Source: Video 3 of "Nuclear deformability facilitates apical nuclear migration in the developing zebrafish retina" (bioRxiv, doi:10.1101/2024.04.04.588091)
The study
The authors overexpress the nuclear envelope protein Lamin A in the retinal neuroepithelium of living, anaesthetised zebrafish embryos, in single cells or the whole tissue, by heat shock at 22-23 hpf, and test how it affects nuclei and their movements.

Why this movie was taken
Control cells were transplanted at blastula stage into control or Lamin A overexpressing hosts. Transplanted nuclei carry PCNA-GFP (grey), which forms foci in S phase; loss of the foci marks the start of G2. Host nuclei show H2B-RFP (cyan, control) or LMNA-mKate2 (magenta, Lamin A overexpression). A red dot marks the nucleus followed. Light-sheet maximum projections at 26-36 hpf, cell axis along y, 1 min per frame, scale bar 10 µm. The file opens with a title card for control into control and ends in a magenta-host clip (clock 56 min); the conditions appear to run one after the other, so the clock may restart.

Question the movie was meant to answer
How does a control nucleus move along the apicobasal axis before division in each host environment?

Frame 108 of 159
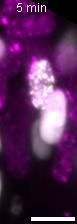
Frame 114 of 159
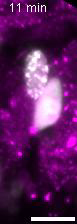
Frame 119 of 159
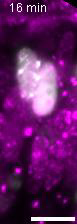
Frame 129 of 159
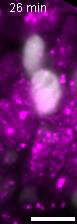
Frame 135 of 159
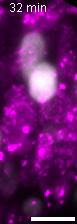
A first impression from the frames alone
Mitosis appears to wait for late apical arrival: G2 lasts about 48 min against 26-28 min. Seen: the delayed nucleus stayed in G2 for about 48 min and entered mitosis only 4-5 min after drawing level with its companion. The control nucleus also entered 4-5 min after arrival, while the companion sat near its mitotic depth for about 25 min first. Known: earlier zebrafish work reports that progenitors whose apical migration is blocked can divide away from the apical surface, so strict waiting is not expected. Inference: position, or compression of the nucleus, might modulate G2 length, with mitosis needing both elapsed time and arrival. The reverse is possible: a slow G2 could delay migration.

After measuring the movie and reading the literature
Longer wait before division, already reported
One normal nucleus among Lamin A-rich neighbours took about 48 minutes, not 28, to enter division, a delay the authors already report across 17-18 cells; their plots show that reaching the apical surface is usually not followed at once by division in that tissue.

Retinal progenitor nuclei travel to the apical surface in G2 and divide there. The first reader noticed that a control nucleus in a Lamin A-overexpressing host arrived late, stayed long in G2 and divided soon after arriving, and wondered whether mitosis waits for arrival. No test of cause can be run on these files: that needs nuclei held back acutely and a cell-cycle sensor.

The timing is real, in one nucleus per host. PCNA-GFP spills from the followed nucleus between 47 and 49 min, and from its companion between 49 and 51 min; in the control host the spill is at 29 min. The companion's G2 is about 25-29 min, and it sits near its final depth for more than 20 min. One part is overstated: the late nucleus came alongside at 44 min, about 5 min before breakdown, but never drew level, staying 3.4-4.8 µm deeper. Two measurements count against a large effect here: published control G2 values reach about 47 min, and the companion's G2 is control-like.

Prompt division after arrival does not generalise. In Video S4 a control nucleus already apical in a Lamin A host breaks down only after about 33 min, and in Video S5 rounding is clear only by about 32 min. Figure 5F shows 17 such waits from 0 to 46 min, median 19; three are 6 min or less, eleven are 16 min or more. Arrival may be necessary but is rarely followed at once by mitosis in this condition. Control waits overlap, reaching 29 min.

I asked whether late arrivals wait less, as a fixed G2 timer would predict. One extra G2 value of 171 min moves the implied correlation from -0.13 to +0.56, so the published plots cannot decide.

The source paper already owns the finding. It shows these two cells in Figure 4B-C, plots G2 length in Figure S5E and arrival-to-breakdown time in Figure 5F, and finds the apical share of mitoses unchanged in the Lamin A line. Its Discussion says that lengthening G2 lets nuclei reach the apical surface before mitotic entry. Vinculin loss in chick also slows migration and delays G2 without misplaced mitoses, and a wing-disc model predicts that crowding lengthens the time to mitosis.

Best reading: in this transplant condition Lamin A-rich surroundings slow travel and also delay entry after arrival, on average. Stiffness as cause, and position as a gate, are untested; a slow G2 delaying movement is not excluded. The small residue is to publish travel time against waiting time per cell. If held nuclei entered mitosis at normal G2 length away from the surface, the gate is wrong.

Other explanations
1. Permissive gate (reader's idea: mitosis needs both arrival and elapsed time): compatible, about 45%, overlapping the best explanation. For: apical share of pH3 mitoses unchanged in the Lamin A line. Against: no acute test; long waits in 11 of 17 cells need something further. The companion's wait of over 20 min with an ordinary G2 fits elapsed time.
2. Arrival triggers mitosis within about 5 min: about 5%. At most 3 of 17 waits are 6 min or less, and 0 of 2 other Lamin A-host clips.
3. Fixed G2 timer independent of position: under 10% across cells, since G2 ranges 24-171 min in the Lamin A host. The companion alone fits a timer. A strict timer predicts a strong negative relation of travel to wait; implied r is -0.13 if the 171-min cell is left out and +0.56 if kept: undecided.
4. Reverse causation, slow G2 delays migration: about 20%. Not excluded. The authors argue signalling is unlikely because control cells are affected, without a direct test.
5. Ordinary cell-to-cell variation in this one clip: about 25% for the clip alone, since control G2 reaches about 47 min; it does not explain the published group difference.
6. Near-simultaneous entry of neighbours (49 and 51 min): chance or coupling, cannot tell from 1 pair.
7. Display artefact: rejected for NEB, where signal spreads into the cell shape within two frames; possible for exact G2 onset.

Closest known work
Nearest: source preprint 10.1101/2024.04.04.588091 (opened): same cells, same G2 lengthening, nearly the same inference. Left as new: only the companion's timing and the point that travel and wait are not plotted per cell.
PMC10609122 (opened, passages): chick neural tube; vinculin loss slows apical migration and arrests or delays cells in G2 with fewer mitoses and no ectopic ones unless the epithelium is disrupted; proposes centrosome-nucleus meeting as trigger. Same: impaired migration with late G2/M. Differs: manipulation of the cell itself, not its neighbours.
PMC7615048 (opened, passages): Drosophila wing disc; a model ASSUMES apical arrival is required for mitosis and predicts crowding slows G2 nuclei and lengthens time to mitosis. Differs: fly tissue and model, no Lamin A.
PMC2791877 (opened, passages): zebrafish retina; directed apical migration precedes mitosis and persists without microtubules. Differs: no neighbour manipulation.
PMC7342018 (opened, passages): wing disc; nuclear movement occurs during mitosis rather than G2, so waiting is not universal.
Strzyz 2015 (recalled: ectopic division after blocked migration), Leung 2011 and Yanakieva 2019 were not retrieved by three searches; leads only.

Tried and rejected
A first shape-fit track failed for the side-by-side control nuclei (frames 44-54) and a watershed version crashed; the elongated-prior fit of a check replaced them. Green fails in the control clip because of the cyan host, so red was used. Inferring per-cell coupling from published dots failed: the digitised values reproduce the paper's means and SDs for migration and G2, but G2 has 18 dots and the others 17, and the sign depends on one cell. Annealed pairings (r about -0.14) share that same arithmetic and are not independent evidence. Matching Video S4 control frames to this movie gave an ordered match (S4 frame 33 to main 57, and on) but with large display differences, so 'same cell' rests on that order and on appearance.

